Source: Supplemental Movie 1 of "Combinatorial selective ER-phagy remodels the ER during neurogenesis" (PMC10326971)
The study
The authors turn human embryonic stem cells (H9) into neurons by inducing NGN2, and use imaging, proteomics and gene knockouts to ask how autophagy and ER-phagy receptors affect the ER in these cells.

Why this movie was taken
It is an additional example of live imaging of wild-type neurons at day 30 of differentiation, with no drug treatment mentioned. The cells express TEX264-GFP (green), an ER-membrane ER-phagy receptor that can be spread through the ER network or form puncta, and mCherry-LC3B (shown magenta; the caption says red), a marker of autophagosomes. Three panels show the same field: merge (left), TEX264-GFP (middle), mCh-LC3B (right). One image every 30 s, 10 frames in this file; no clock is printed. Circles may be drawn on some frames as the authors' annotations. Scale bar 10 µm.

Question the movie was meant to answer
How are the TEX264 and LC3B signals distributed in neuronal processes, how do they relate to each other, and how do they behave over time?

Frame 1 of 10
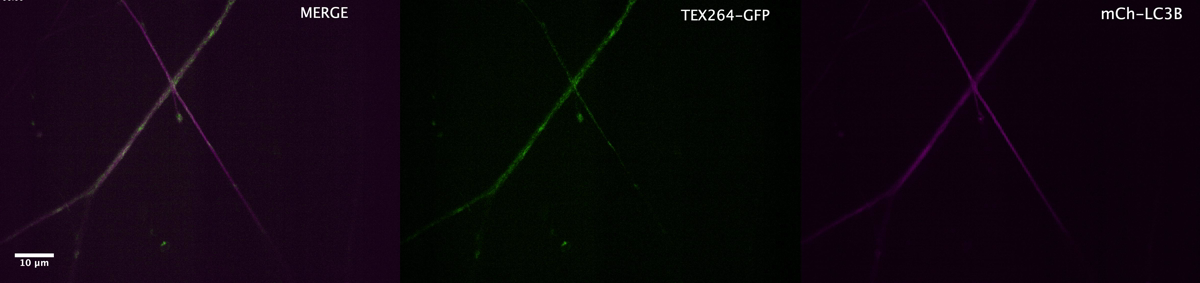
Two processes of day-30 human neurons cross here, and each carries endoplasmic reticulum (ER) far from its cell body. Neurites have to renew this ER locally or send it back for disposal. In other work, TEX264 sits in the ER membrane and binds LC3 through a cytosolic motif, so that pieces of ER are enclosed in autophagosomes; in axons these typically form distally and ride dynein toward the soma, acidifying as they fuse with lysosomes. LC3B is diffuse in the cytosol until it is lipidated onto such membranes. The movie asks whether TEX264 leaves the network for puncta, and whether those carry LC3B and move.

At this moment most TEX264 appears to be in continuous ER. It fills the thicker, branching process with a mottled texture, and runs faintly along the thin one with a short denser stretch, perhaps an ER widening or a vesicle. LC3B is mostly smooth along both, so largely cytosolic, and is relatively stronger in the thin process, probably because a different cell expresses more of it. A compact TEX264 body beside the crossing has weak LC3B, making it a candidate ER-phagy structure; since GFP is quenched by acid, it is probably not fully acidified. One frame cannot show movement.

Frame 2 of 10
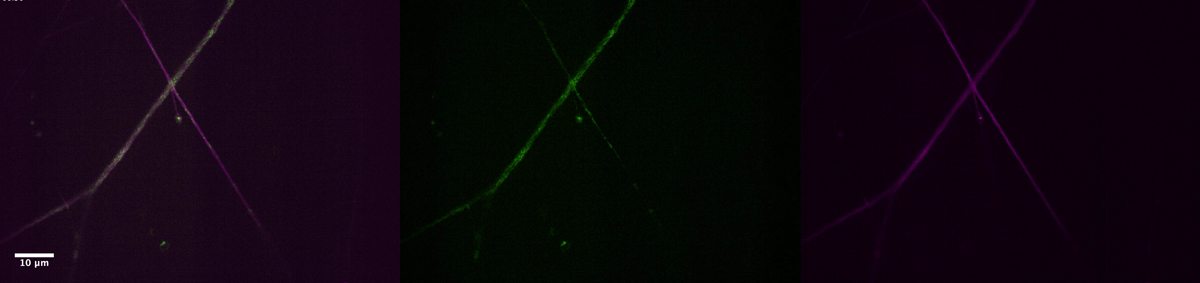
Over these 30 s the ER in the thick process keeps its layout, while TEX264 along the thin process is rearranged. Its faint line now shows short dense stretches and dots at different places beyond the crossing, with little matching enrichment of LC3B, which stays smooth there. These are more likely ER tubules shifting or widening locally, or small TEX264-bearing vesicles in transit, than autophagosomes. In other work, axonal carriers move at roughly 0.5-1 µm/s, so one could travel 15-30 µm between images; I cannot match individual dots or assign them a direction.

The compact TEX264 body beside the crossing has stayed put, so it is not undergoing sustained transport. Its LC3B now looks more point-like, which keeps it a candidate ER-phagy structure, perhaps held in a fine side branch, although a small focus change could also sharpen it. A stationary ER-filled swelling or cell debris remains possible.

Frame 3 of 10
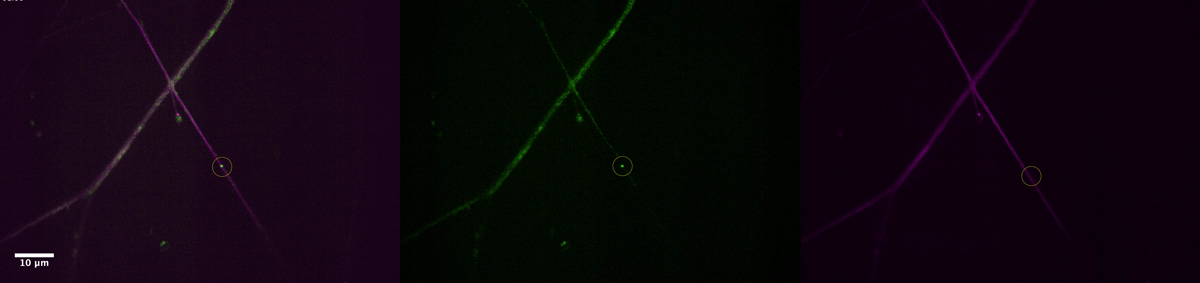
A compact, TEX264-rich structure under about 1 µm across has appeared in the thin process, roughly 24 µm beyond the crossing, where the previous image showed only faint ER. The authors circle it. Autophagosome formation in other neurons takes minutes, so this structure probably travelled in, already formed, between images; local ER condensation or arrival into focus is also possible. Because it stands out well above the surrounding membrane, TEX264 is probably concentrated in it, as expected when the receptor gathers in ER cargo.

Its LC3B status is unsettled. It looks pale in the merge, but LC3B shows no distinct dot above the cytosolic signal there, nor in the circle drawn about 3 µm farther along the process, so that offset cannot be read as movement between the two channels.

The swelling beside the crossing is changing inside. Its TEX264-bearing membrane stays put, but its LC3B point has brightened and shifted about 1 µm, to the edge where a faint strand leads toward the crossing. LC3B is therefore on a small organelle, probably an autophagosome, that moves independently of the swelling's ER. The thick process keeps its ER network.

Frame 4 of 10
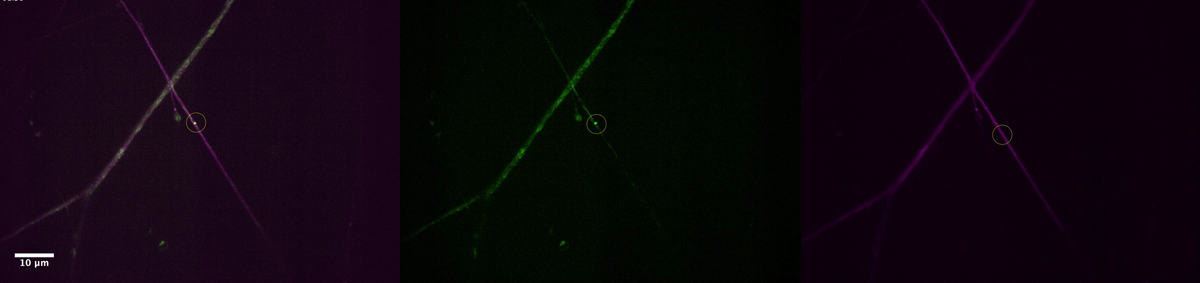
The TEX264-rich structure is being carried along the thin process. The site it occupied 30 s ago is now empty, and an equally compact, bright body sits about 13 µm nearer the crossing. If it is the same one, as its matching look and the authors' circle suggest, its net speed is about 0.4 µm/s. This is too far for diffusion of something this size in half a minute, so a microtubule motor is probably pulling it; pauses between images would hide faster runs. In other neurons, axonal LC3 puncta move mainly toward the soma, averaging about 0.2 µm/s including pauses (PMC11455771), but the soma is out of view, so direction is unproven.

The faint ER remains along its path, so a discrete carrier fits better than local ER condensation. LC3B still shows no clear separate dot on it, nor in the circle about 3 µm behind.

A second organelle is on the move. The LC3B point has left the swelling and now lies about 2 µm away on the faint strand toward the crossing, while the TEX264 stays behind. It carries little TEX264, so it is an LC3B-bearing vesicle, probably an autophagosome, leaving the swelling rather than a piece of its bulk ER.

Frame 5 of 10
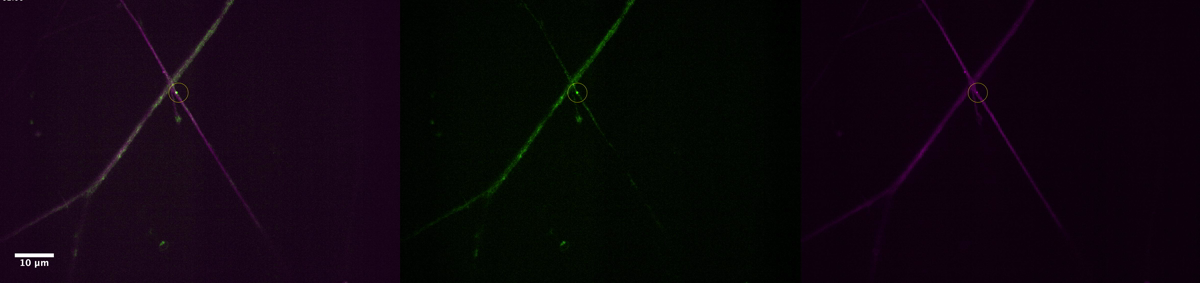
The thin process is still carrying its TEX264-rich structure the same way: it has gone about 9 µm further and now sits roughly 3 µm short of the crossing, still compact and bright. Net speed is about 0.3 µm/s, slightly below the last interval. Two successive steps in one direction fit processive motor transport, probably by dynein if the soma lies ahead. The faint ER stays in place behind it, so the structure has probably separated from the network.

LC3B now shows a distinct dot on it, well above the cytosolic signal and coincident with TEX264. Because the two labels share one moving spot, it is probably an autophagosome holding TEX264-marked ER. Sharper focus or added LC3B could explain why the dot stands out only now. Its persistent GFP suggests it is not strongly acidified.

The LC3B point has left the strand, and a similar one with little TEX264 has appeared on the thin process about 3 µm past the crossing. If it is the same organelle, it covered about 10 µm at 0.3 µm/s. The swelling keeps its TEX264 without the LC3B point, so it is probably an ER-filled swelling on a fine side branch, or on a separate fine neurite running beside the thin process, from which an LC3B-bearing organelle has departed.

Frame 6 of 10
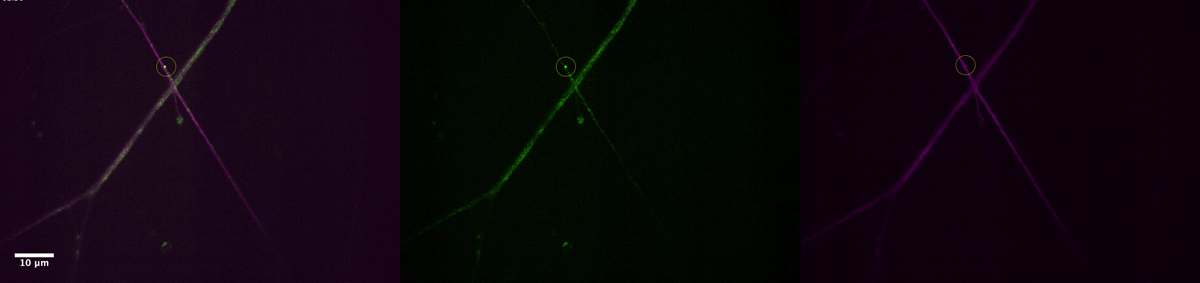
The thin process has now carried its TEX264-rich structure through the crossing and about 5 µm out the other side, still along its own line. It did not switch into the thick process, as expected if motors are walking on microtubules inside a separate neurite that merely overlaps the other one.

This is the third step in the same direction, about 8 µm, bringing the total to 30 µm in 90 s. Net speed has eased from 0.43 to 0.31 to 0.26 µm/s. Pausing or slower motor activity could explain this, but images 30 s apart cannot separate the two. Sustained one-way travel fits dynein carrying an autophagosome, with the soma's direction still unproven.

The TEX264 signal stays compact and bright, so GFP is not visibly being quenched, and LC3B again forms a dot at the same spot. The two labels have crossed together, which makes chance overlap unlikely.

Ahead of it, a weaker LC3B point now lies about 11 µm past the crossing. This is probably the organelle that left the swelling, another 8 µm along. With little TEX264, it either holds little of this ER or has acidified enough to quench GFP. Two LC3B-bearing carriers thus travel the same way in one narrow process.

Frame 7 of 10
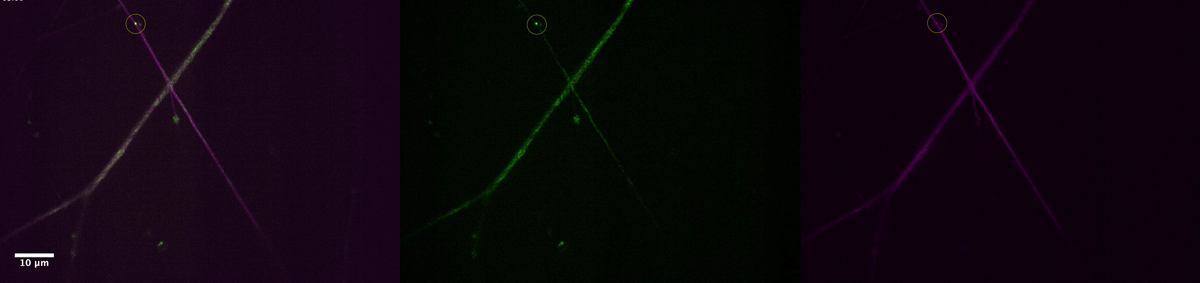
The TEX264-rich structure is moving faster again. The thin process has carried it about 13 µm further along the same line, so it now lies roughly 17 µm past the crossing. Net speed is back to about 0.4 µm/s, even after allowing for a sample drift of about 1 µm. The earlier decline was therefore not a progressive loss of motor activity. Brief pauses between runs, or a temporary slowing near the crossing, are more likely.

Four steps in one direction, about 43 µm in 2 min, strengthen the case for processive microtubule transport. They fit a dynein-driven autophagosome, but kinesin remains possible while the soma is out of view.

TEX264 remains compact and bright on it, and LC3B forms a dot at the same place for the third image running. That persistence through faster travel argues that both labels are on one organelle. A fainter spot just beside it lies where the ER already looked wider, so it is probably resident ER rather than a fragment. The other LC3B point, which was running ahead, is no longer seen and has probably left the field. The ER behind and the swelling beside the crossing keep their places.

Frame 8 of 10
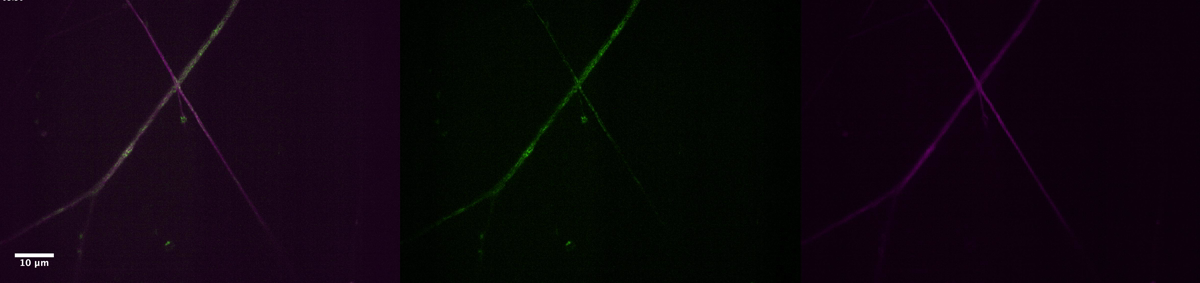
The thin process has probably carried its TEX264-rich structure out of view. Only about 7 µm of process remained ahead of it, and at its last speed of roughly 0.4 µm/s it would cover that in under 20 s. Its LC3B dot has gone with the TEX264. Acidification would quench GFP but largely spare mCherry, so the loss of both fits departure better than quenching; a loss of focus is possible, but the rest of the process stays sharp.

Faint, slightly widened ER remains where the dimmer spot lay beside the carrier, which supports that spot being resident ER. The rest of the network also stayed behind, as expected if only a discrete carrier was moving.

The body beside the crossing, allowing for about 2 µm of sample drift, keeps its place. It now shows a lobed TEX264 rim around a dimmer centre, at the end of a faint strand that also carries some LC3B. This better fits a membrane-filled swelling on a fine side branch, although sharper focus may have revealed it. LC3B along the two main processes is smooth again; a small LC3B dot persists only in a very faint third neurite at the edge of the field.

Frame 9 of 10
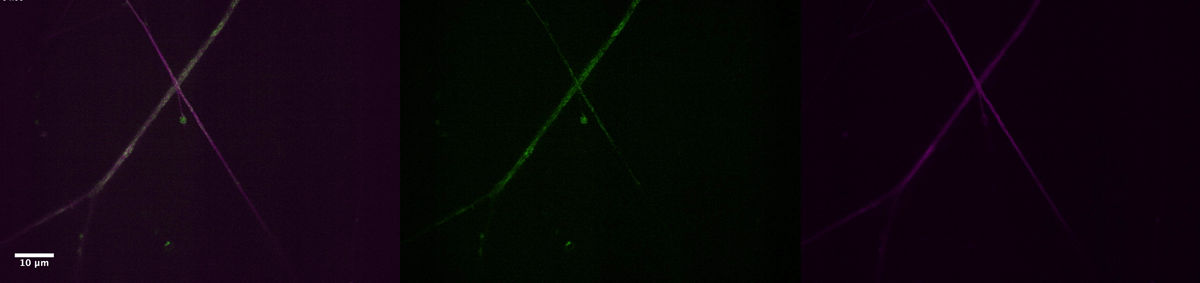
No new TEX264-rich carrier has entered the thin process, and the earlier one has not come back into view. This fits continued one-way travel out of view, and suggests such carriers are sparse here, although a fast one could pass between images.

What remains is the resident ER. In the thin process the slightly widened ER about 17 µm past the crossing is still there, two images after the carrier passed, so it belongs to the network. Along the rest of the process, the short dense stretches shift slightly, probably through small ER tubule movements and noise. The thick process keeps its dense ER patch in place, with only its fine mesh changing.

The body beside the crossing is still stationary but now looks more filled, and its TEX264 strand has faded. Last image's dim centre was therefore probably a matter of focus or noise, not a stable hollow structure. LC3B shows no new puncta, so there is no visible sign of autophagosome formation here.

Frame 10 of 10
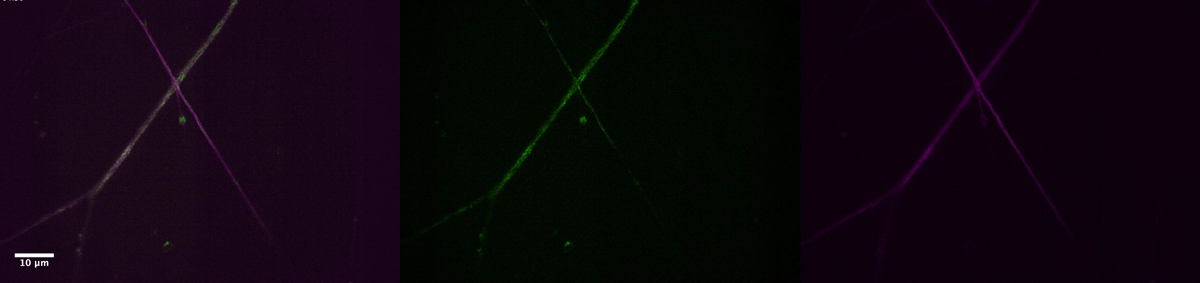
The ER network holds its layout through this last interval, and no new carrier appears in either process. The thick process keeps its dense ER patch, and the thin process keeps its widened ER about 17 µm past the crossing. A short dense stretch just beyond the crossing has evened out, a change small enough to be tubule movement or noise.

The swelling beside the crossing remains in place, still TEX264-rich and without the LC3B point that left it earlier. The faint LC3B strand leading toward it persists although its TEX264 has nearly faded. A thin cytoplasmic branch ending in an ER-filled swelling fits best, since debris would not be expected to send an LC3B-bearing organelle along a strand.

Over about 4.5 min, then, most TEX264 stayed in resident ER, while two discrete carriers moved the same way: one rich in TEX264 with an LC3B dot in three successive images, the other LC3B-bearing with little TEX264. The first is probably an ER-phagy autophagosome. Whether its ER is enclosed, and whether it is heading for the soma, remains unproven here.

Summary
These human neurons keep a continuous endoplasmic reticulum (ER) along their processes, and TEX264 mostly marks this resident network. In other work, TEX264 binds lipidated LC3 so that ER pieces enter autophagosomes, which dynein carries toward the soma (axonal transport: PMC10304398).

From 0 to 0.5 min the movie shows mainly network TEX264 and smooth, probably cytosolic LC3B, with one LC3B point inside a TEX264-rich swelling beside the crossing. At 1 min a compact TEX264-rich structure appears in the thin process, probably having travelled in already formed. Through 3 min it moves one way for about 43 µm, at net speeds of 0.26–0.43 µm/s, slowing around the crossing and then speeding up, so a microtubule motor is probably pulling it along its own neurite. From 2 to 3 min it carries a coincident LC3B dot. Meanwhile the LC3B point leaves the swelling along a fine strand (1–1.5 min) and probably continues into or beside the thin process, past the crossing and ahead of the carrier (2–2.5 min). By 3.5 min both are gone, most likely out of view. Up to 4.5 min the resident ER keeps its layout, no new carrier appears in the two main processes, and the swelling stays stationary.

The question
The movie answers much of it. Distribution: TEX264 is mainly in network ER, with one compact moving structure; LC3B is mostly smooth along both processes, with a few small dots (frames 1, 8 and 10). Behaviour: the TEX264-rich structure moves in one direction in frames 3–7 and is absent from frame 8, while the network stays.

Relation: the two signals coincide on the moving structure in frames 5–7, within about 0.2 µm. In frames 3 and 4 no LC3B dot is resolved on it, and the LC3B circles there are offset without a dot inside. A second moving LC3B point (frames 2–6) has little TEX264 once outside the swelling, so not every LC3B structure is TEX264-rich. Origin, acidification, enclosure of ER and direction relative to the soma are not shown.

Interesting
1. Two LC3B-bearing carriers differ in TEX264. The poor one may hold other cargo, or hold TEX264-GFP quenched by acid. The difference is clear, the cause a guess. An acid-stable tag on TEX264, an LC3-binding-deficient TEX264 and bafilomycin would separate these.

2. An LC3B point leaves an ER-filled swelling. Swellings could be sites where autophagosomes form, or merely where they pause. The exit is clear; its link to the dot past the crossing rests on 30 s sampling. Another movie of this study shows a TEX264- and LC3B-positive punctum leaving a dilated axonal region. Faster imaging with an early marker such as FIP200 or WIPI2 would test this.

3. The carrier slows near the crossing, then recovers. Contact between neurites or local ER could cause pauses, or this could be chance. The speed change is fairly certain within 30 s sampling, but the cause is a guess. Imaging every second over many crossings, with microtubule and dynein markers, would test it.

4. The two processes differ in balance: the thick one is richer in TEX264, the thin one relatively richer in LC3B. This could reflect dendrite versus axon, or two cells expressing the reporters unequally. MAP2 and axonal markers, sparse labelling and endogenous ER staining would distinguish these.

